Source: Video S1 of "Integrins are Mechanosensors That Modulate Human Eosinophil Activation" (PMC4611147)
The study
The authors purify eosinophils from human peripheral blood, let them settle on the bottom glass of a parallel-plate flow chamber, and use confocal fluorescence microscopy to follow calcium, cell shape and movement in individual cells when fluid is perfused over them.

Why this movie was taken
It is the example recording of cells before and after fluid perfusion is switched on. Upper panel: fluorescence of the calcium dye Fluo-3 (brighter when cytosolic calcium rises). Lower panel: transmitted-light image of the same field, showing cell outline. The black area on the right is empty. 20x objective, room temperature. The recording covers 10 min of real time, greatly accelerated; perfusion starts after about 5 min (6 s into playback), roughly halfway. No clock or scale bar is visible in the frames supplied. The coating of the glass (none, collagen or fibronectin) is not stated for this movie, and no drug is mentioned.

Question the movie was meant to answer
Do the calcium signal, shape or position of the cells differ before and after the start of flow, and if so how and when?

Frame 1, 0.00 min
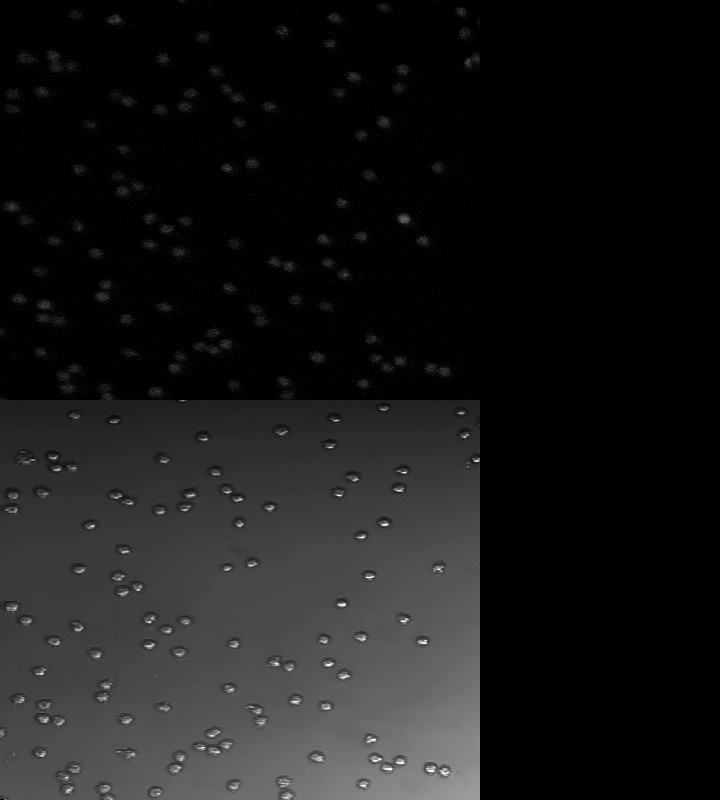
These are human eosinophils, blood granulocytes packed with toxic granule proteins, settled on glass in still fluid. In the body they leave the bloodstream by rolling and then gripping the vessel wall through integrins, all while blood flow drags on them. Once activated, they flatten, polarise and crawl by remodelling actin. Cytosolic calcium is one signal that can drive this: at rest, pumps keep it near 100 nM, and a stimulus can raise it quickly by release from the endoplasmic reticulum and entry across the plasma membrane. The experiment asks whether fluid flow alone, with no mentioned chemical stimulus, is enough to trigger calcium signals, shape change or movement. The first five minutes without flow give each cell its own baseline.

The population now looks largely quiescent. Nearly all cells have weak, fairly uniform Fluo-3 fluorescence, consistent with low calcium, and most are compact and rounded, lying singly or in small groups. One cell toward the right is clearly brighter; it may be signalling spontaneously or simply hold more dye, which a single frame cannot settle. A few cells are irregular or elongated, so some have probably already begun to spread or polarise on the glass. How firmly the rest are attached cannot yet be judged.

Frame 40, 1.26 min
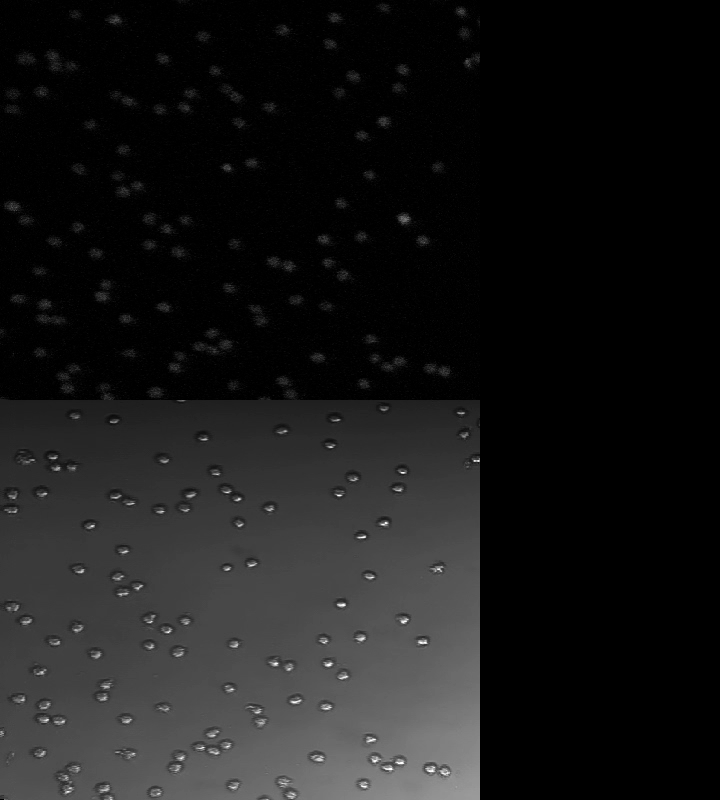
The eosinophils stay at rest in still fluid: over this first minute or so Fluo-3 stays low and steady in almost every cell, with no flash or lasting rise beyond frame-to-frame flicker. Calcium pumping and leak are therefore probably in balance, and settling on the glass is not setting off visible calcium spikes across the population.

The brighter cell toward the right stays bright throughout. That steadiness argues against a brief spontaneous transient and fits heavier dye loading better, though sustained high calcium remains possible because Fluo-3 is a single-wavelength dye.

Cell outlines hardly change. The compact cells remain rounded and the few irregular ones neither spread further nor crawl away; only slight shifts appear, for example in a cell at the lower edge. Actin remodelling is thus too limited to drive obvious migration. Staying put does not prove firm adhesion, since nothing is yet pulling on the cells.

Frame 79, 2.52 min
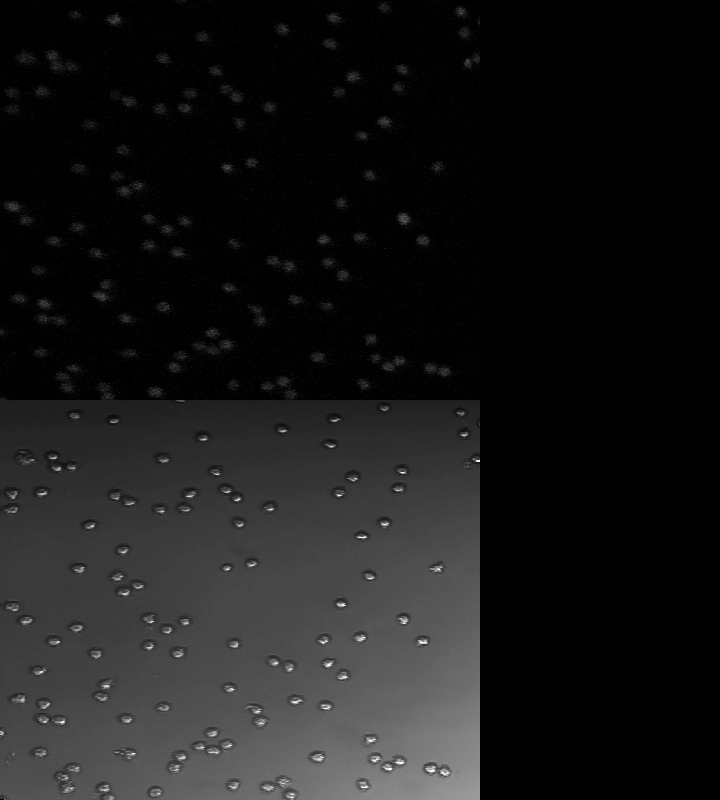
The eosinophils remain at rest in still fluid, now for about two and a half minutes, and Fluo-3 shows no flash or sustained rise in any cell that stands out from the flicker. The brighter cell toward the right is still the brightest and, if anything, slightly dimmer, which again gives no sign of calcium spiking.

One cell does behave differently. An eosinophil at the lower edge gradually moves into view, shifting by roughly one cell diameter until it lies beside a neighbour. Nearby cells hold their places, so this is not drift of the whole field. The cell may be crawling by actin-driven protrusion, since about a cell diameter per minute is plausible for granulocytes, but passive sliding of a loosely attached cell is not excluded. Its Fluo-3 stays as dim as its neighbours', so this displacement occurs without a visible calcium rise. Most other cells stay compact, so the no-flow baseline includes rare movement but no general activation.

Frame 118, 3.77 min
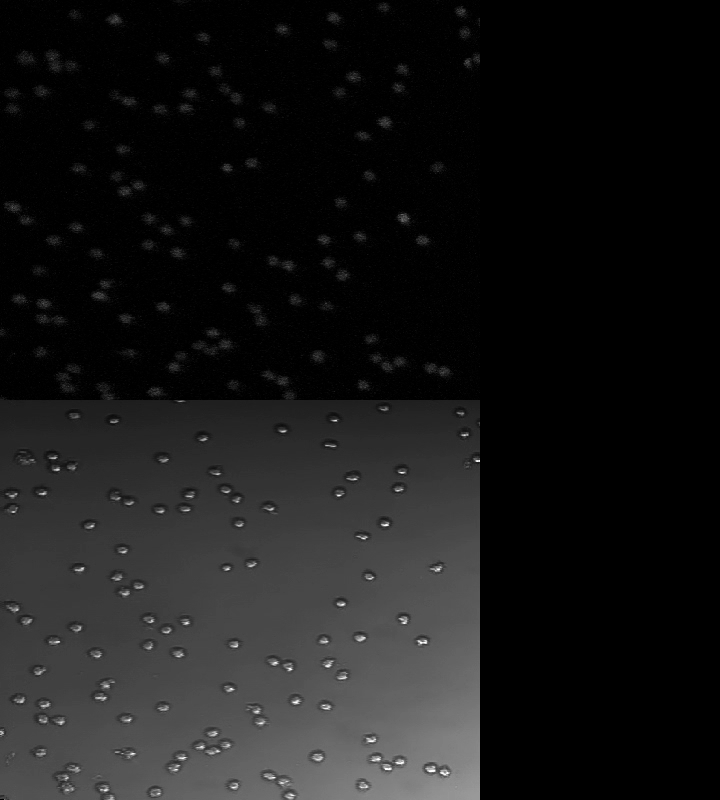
The eosinophils remain quiescent as a population in still fluid. Fluo-3 stays low, with no transient or lasting rise beyond flicker, so nearly four minutes on glass have not produced visible calcium spiking. The brighter cell toward the right is not quite steady: it fades slowly and is now about a quarter below its starting level while its neighbours hold. That may be a slightly raised calcium being cleared, or dye loss from this one cell.

Slow movement continues in one eosinophil in the small group at the lower edge, the one noted earlier. It keeps advancing in small steps, by a little under one cell diameter, and passes along its neighbour while nearby cells stay put. This persistence favours active crawling, presumably actin-driven, over passive sliding, though no clear leading edge is resolved. Its Fluo-3 does not brighten.

A few other cells reshape in place: one in the upper right lengthens slightly, and another near the upper centre sends out a thin projection by about 3.2 min. These probably reflect limited, local cortical actin remodelling. Slow motility and mild shape change therefore belong to the no-flow baseline, without a detectable calcium signal.

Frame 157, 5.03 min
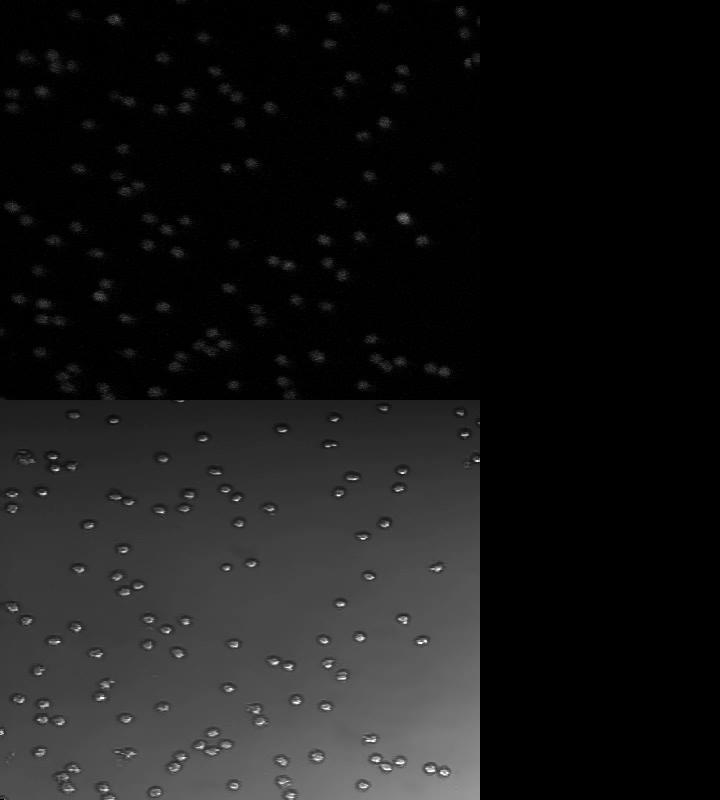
The eosinophils remain at rest as a population up to about the time perfusion is due to start. Fluo-3 stays low in nearly all of them, and neither a shared calcium rise nor a common displacement shows that flow has yet acted.

The brighter cell toward the right is the exception. Its Fluo-3 increases over the first half minute or so and stays raised, while its outline and position barely change. This weakens the earlier view that heavy dye loading alone explains it: the cell probably has a modest, spontaneous calcium rise, although a small focus change could contribute.

One eosinophil in the lower-edge group, probably the crawler noted before, leaves its neighbour and travels about one and a half cell diameters in steady steps. Its neighbours stay put, so this favours active, presumably actin-driven crawling, again without detectable brightening. Here, then, calcium elevation and locomotion occur in different cells, both apparently before flow.

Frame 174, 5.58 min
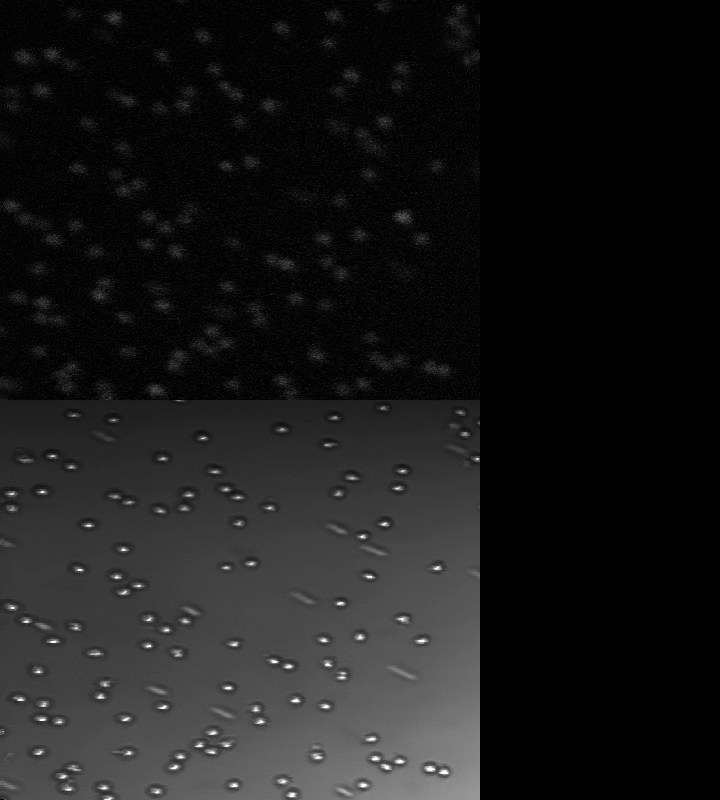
Fluid flow now reaches the eosinophils. At about 5.06 min two residents are caught being displaced: the earlier crawler near the lower edge and one member of a small group at the upper left. Both are gone within a few seconds. From about 5.2 min other eosinophils sweep across the field as short parallel streaks, few at first and then many. They are probably weakly attached cells dislodged upstream, since faint Fluo-3 smears accompany them and most residents remain. The crawler's loss shows that motility on glass does not guarantee a grip that resists drag.

Most others hold position, the first direct evidence that they adhere, probably through integrins or nonspecific contact with the glass. They have not visibly flattened or begun migrating. Their outlines change together across the field, first to dark discs and then to rounder, glossier shapes, so a focus shift is likelier than contraction.

Fluo-3 shows no population-wide rise, and the brighter cell gains nothing further. Drag thus acts at once, whereas any calcium response must lag by more than about 30 s or be too small to detect here. From about 5.2 min a faint, even Fluo-3-channel haze fills the spaces between cells. It may be dye carried or washed out by the fluid, a reminder that perfusion can change the medium as well as the drag.

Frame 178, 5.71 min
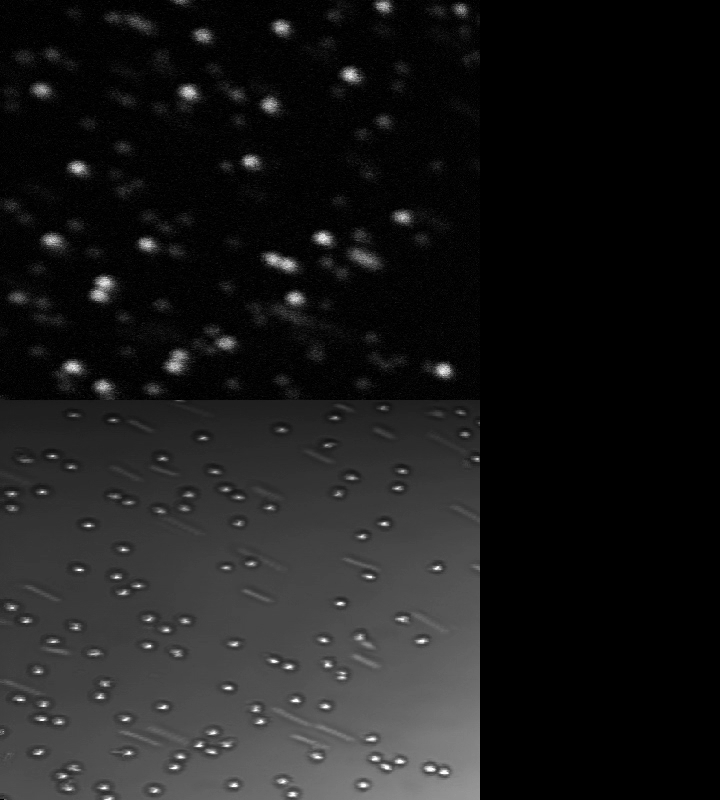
Calcium signalling begins in the eosinophils under flow, about 33 s after drag first moved cells. Two or three cells brighten at about 5.61 min, then more follow, until roughly two dozen residents, about a quarter, have high Fluo-3. Each jumps from dim to bright within about 2 to 4 s, and the early responders are still bright. Because dim neighbours lie beside them, a focus change cannot explain this. The previously brighter cell joins late, with a clear further rise.

The scattered, staggered onsets do not form a travelling wave; each cell seems to cross its own threshold. Two touching pairs respond close together, which could be local signalling or chance. The lag argues against simple instant opening of stretch-gated channels and suggests a build-up step, perhaps leading to store release. Later work on human eosinophils under flow attributes the rise to internal stores and reports that ryanodine nearly doubles the delay (PMC7829934). Something carried by the perfusate, or released by cells, is not excluded here.

The responders stay put and remain compact, so calcium rises before any visible spreading or crawling. Unattached cells continue to stream past.

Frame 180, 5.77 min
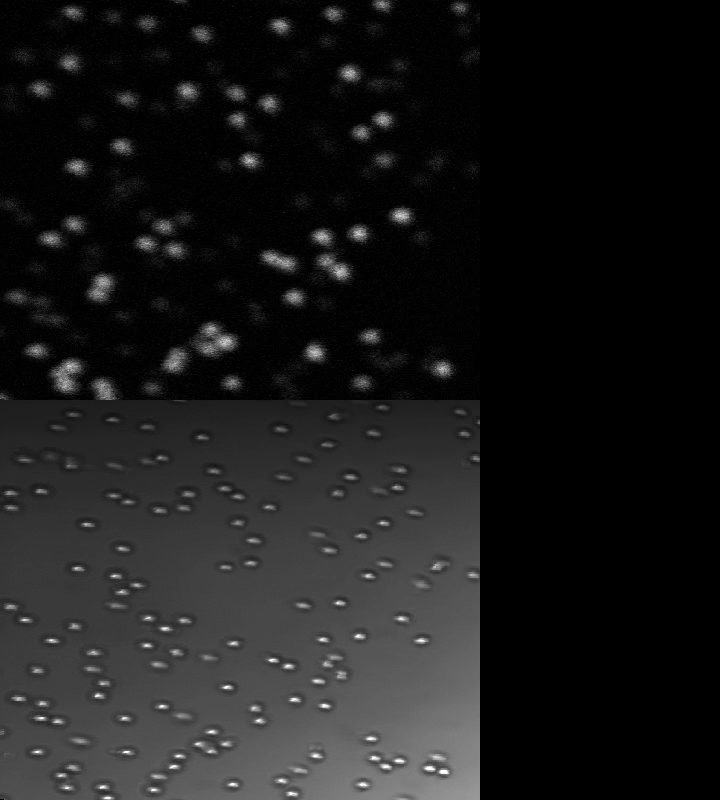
Calcium signalling recruits rapidly through the eosinophil population under flow. In about 4 s the number of cells with high Fluo-3 roughly doubles, to perhaps half the residents. New responders rise from dim to bright within one or two frames, scattered across the field and filling in several small groups, including one near the lower centre and another at the lower left. Earlier responders remain raised; their slightly softer signal coincides with blurred outlines, so focus may explain it.

The steepening recruitment suggests that many cells share a similar delay after flow onset. Probably each releases stored calcium on crossing its own threshold, but a shared soluble trigger remains possible. Grouped responses could reflect neighbour signalling, yet some close neighbours stay dim.

A few passing cells also leave bright Fluo-3 smears, so stable attachment here is not required to sustain high calcium. Passing cells' streaks then shorten, suggesting a brief slowing of flow, while recruitment continues. Residents still show no clear spreading or crawling.

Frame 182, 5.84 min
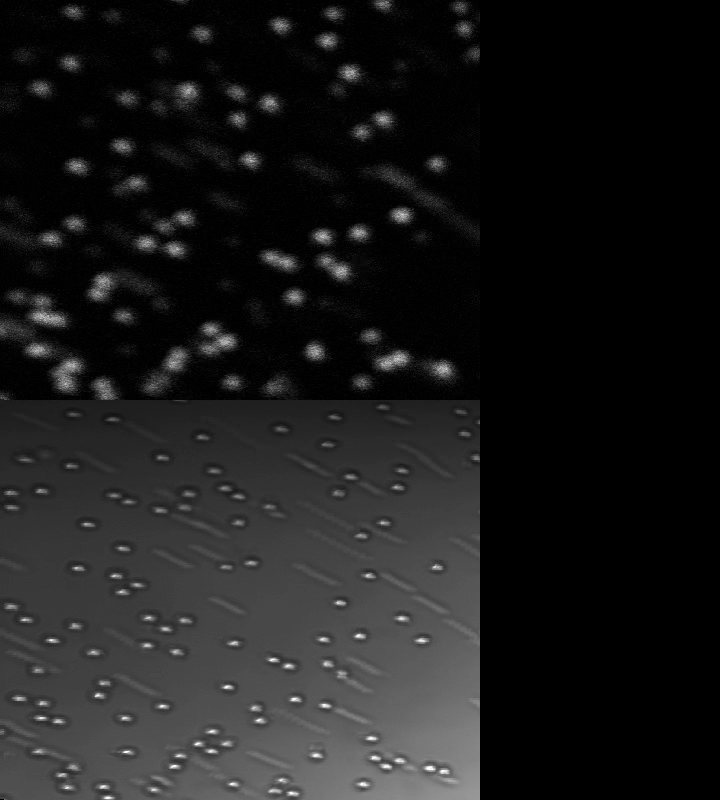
The eosinophils keep joining the calcium response as flow picks up again. Over about 4 s, roughly ten more residents switch from dim to bright Fluo-3, including late responders in the small lower-left group, a pair near the lower right and one cell toward the upper right. About six in ten attached cells are now signalling. Passing cells draw long streaks again after the brief slowing, yet recruitment neither stopped nor surged with these changes. Each cell therefore seems committed by earlier stimulation rather than tracking moment-to-moment drag.

Most earlier responders stay bright, suggesting continued calcium release or entry against the pumps. In a four-cell group left of centre, one member has just switched on while another looks somewhat dimmer. That fall is modest and the whole field is softening, so it is not good evidence of recovery.

Some passing cells, including one leaving a long Fluo-3 streak, also carry high calcium. A few bright compact cells counted earlier have gone, so some were probably slow passers, not residents. Those remaining still neither spread nor crawl.

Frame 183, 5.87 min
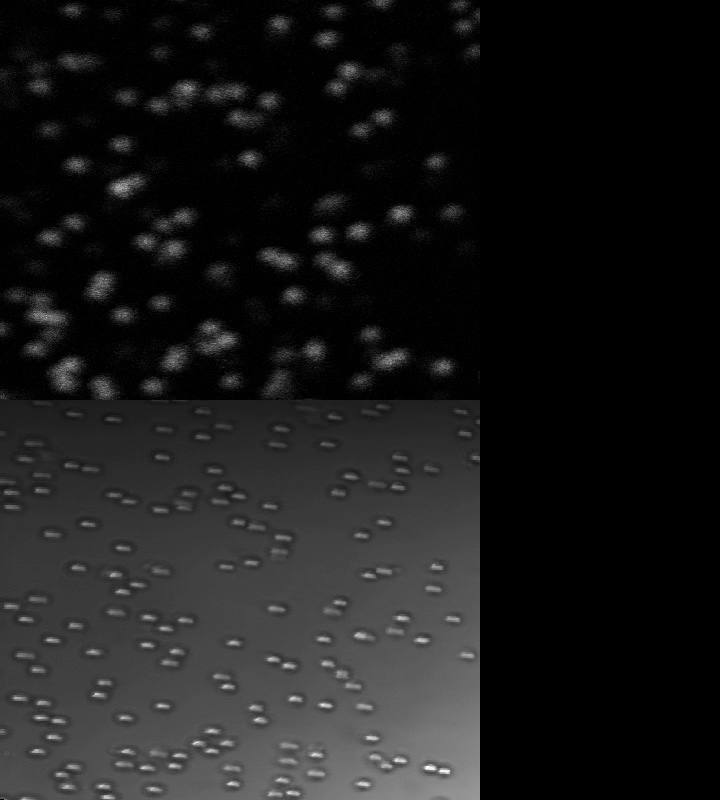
The eosinophils keep their calcium high as flow slows sharply, so the response does not depend on steady drag from one second to the next. Over about 2 s the passing cells' long streaks shorten to compact, slightly stretched outlines, yet nearly all responding residents remain bright. This slowing comes about 6 s after the previous one, so the flow is probably pulsed; a peristaltic pump was used in later eosinophil work of this kind (PMC7829934). The residents' shared softening looks more like defocus than calcium recovery.

Recruitment continues, below its peak rate: about six more residents switch on, including a single cell left of the lower centre, one near the upper centre and the lower-left member of a touching pair. Roughly two thirds of residents are now bright. The rest stay dim beside bright neighbours, so delays, thresholds, store content or dye loading probably differ between cells.

The slower passers also show individual calcium states: some carry moderate Fluo-3, others are barely visible. Firm attachment here is thus not required for raised calcium, although passers may lie above the focal plane and look falsely dim. The residents remain compact and in place.

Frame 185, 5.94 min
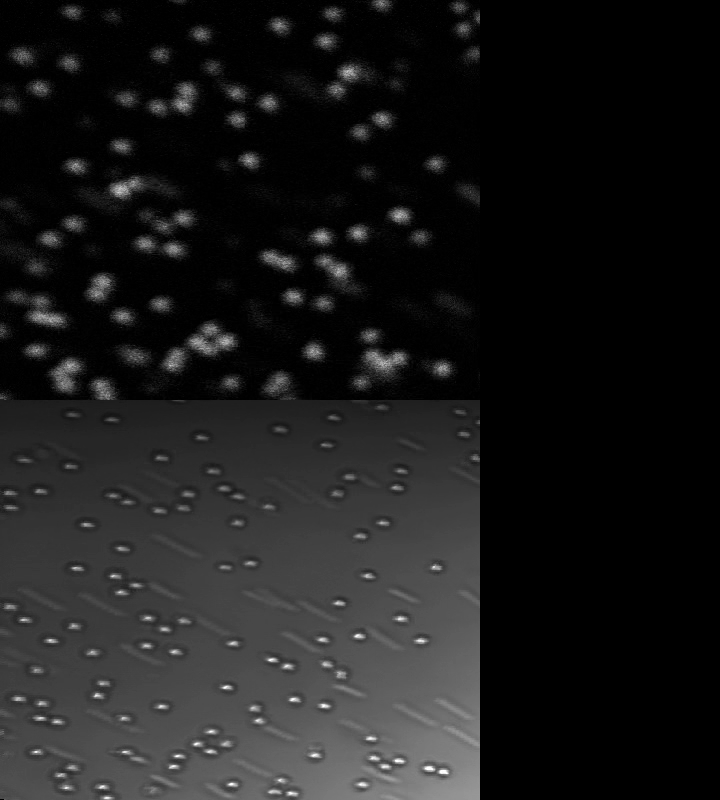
The eosinophils hold their high calcium as flow returns, and recruitment goes on. Over about 4 s the passing cells stretch from compact outlines into long parallel streaks again, while nearly every responding resident stays bright and in place. Their Fluo-3 partly recovers as outlines come back toward focus, so the softening during slow flow was mainly defocus, not calcium recovery.

About eight new responders are scattered: single residents at the upper left and right of centre become bright within one or two frames, and one toward the right edge rises more modestly. The last dim member of the four-cell group near the lower centre has joined, as has a member of the lower-right trio. About three quarters of the residents are now signalling, with nearly a fifth still clearly dim. Some of these may have begun rising before flow resumed, so varied cellular delays explain them at least as well as fresh drag. High calcium probably persists through continuing store release, perhaps with calcium entry.

Residents remain compact, with no clear spreading or crawling, so any shape response lags the first calcium rises by at least 20 s.

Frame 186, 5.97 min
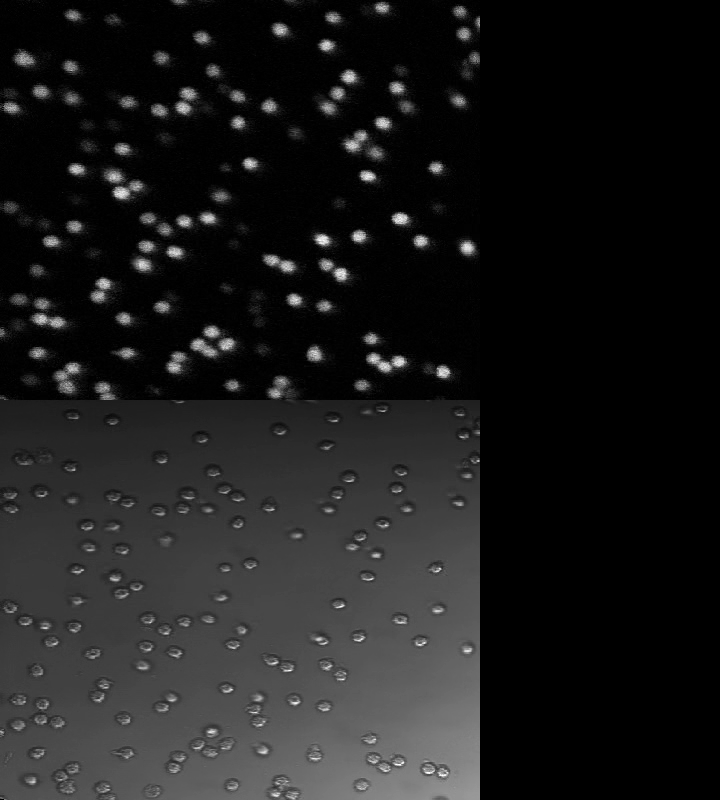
The eosinophils keep their calcium high as flow slows again, about 6 s after the previous slowing. Within about 2 s the passing cells' streaks give way to compact, rounded outlines, while nearly every responding resident stays bright and in place. The apparent general gain in Fluo-3 arises with suddenly sharper, granular outlines across the field, so an abrupt focus step explains most of it, not a second calcium surge.

About six residents brighten beyond their neighbours, notably one right of centre, one at the upper right, one near the upper centre and one in the four-cell group left of centre, so recruitment continues. Four in five residents are now signalling. About fifteen sharply outlined cells remain dim, which probably reflects real differences in delay, responsiveness or dye loading.

Many passers are now clearly bright, although some are faint, so high calcium does not require lasting attachment here. One lower-left cell has a thin point, possibly a stretched contact; the other residents have not visibly spread.

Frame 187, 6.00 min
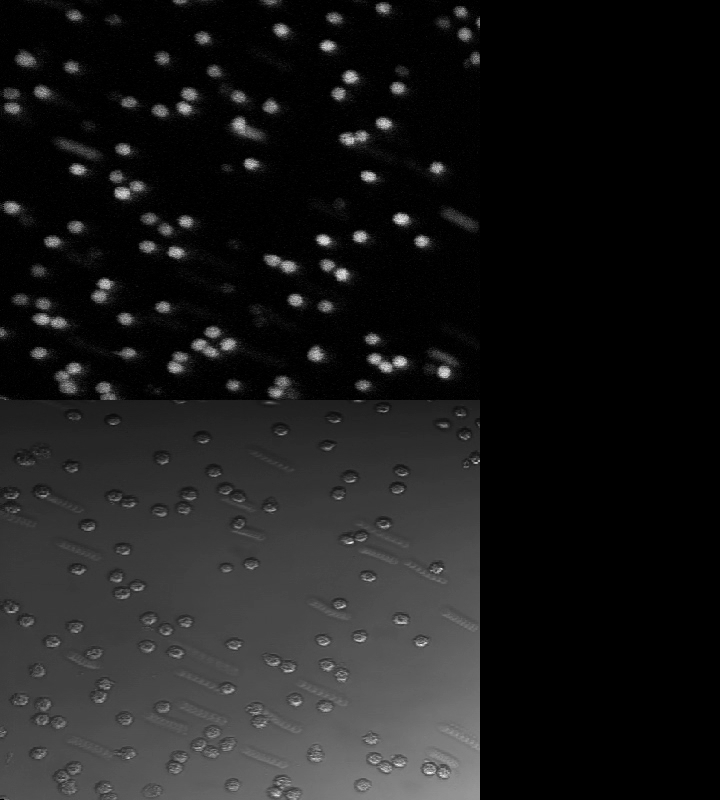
The eosinophils keep their calcium high as flow picks up again, and the attached population can now be told apart from the passers. Within about 2 s the compact passing cells become long parallel streaks, and several bright round cells, including one near the right edge, leave their places. They were passers rather than adherent responders, so single slow-flow frames overstate the responding residents. Those that remain hold position with steady Fluo-3, so the renewed drag produces neither a second calcium surge nor recovery. Their typical signal is now about four to five times the still-fluid level.

Recruitment is nearly over: two residents at the left edge brighten, while about fifteen sharply outlined cells stay dim in place. Adhesion under drag is thus not enough to guarantee a prompt response.

The pointed lower-left cell keeps its thin extension and its place, consistent with a stretched contact. The others remain rounded, without clear spreading or crawling.

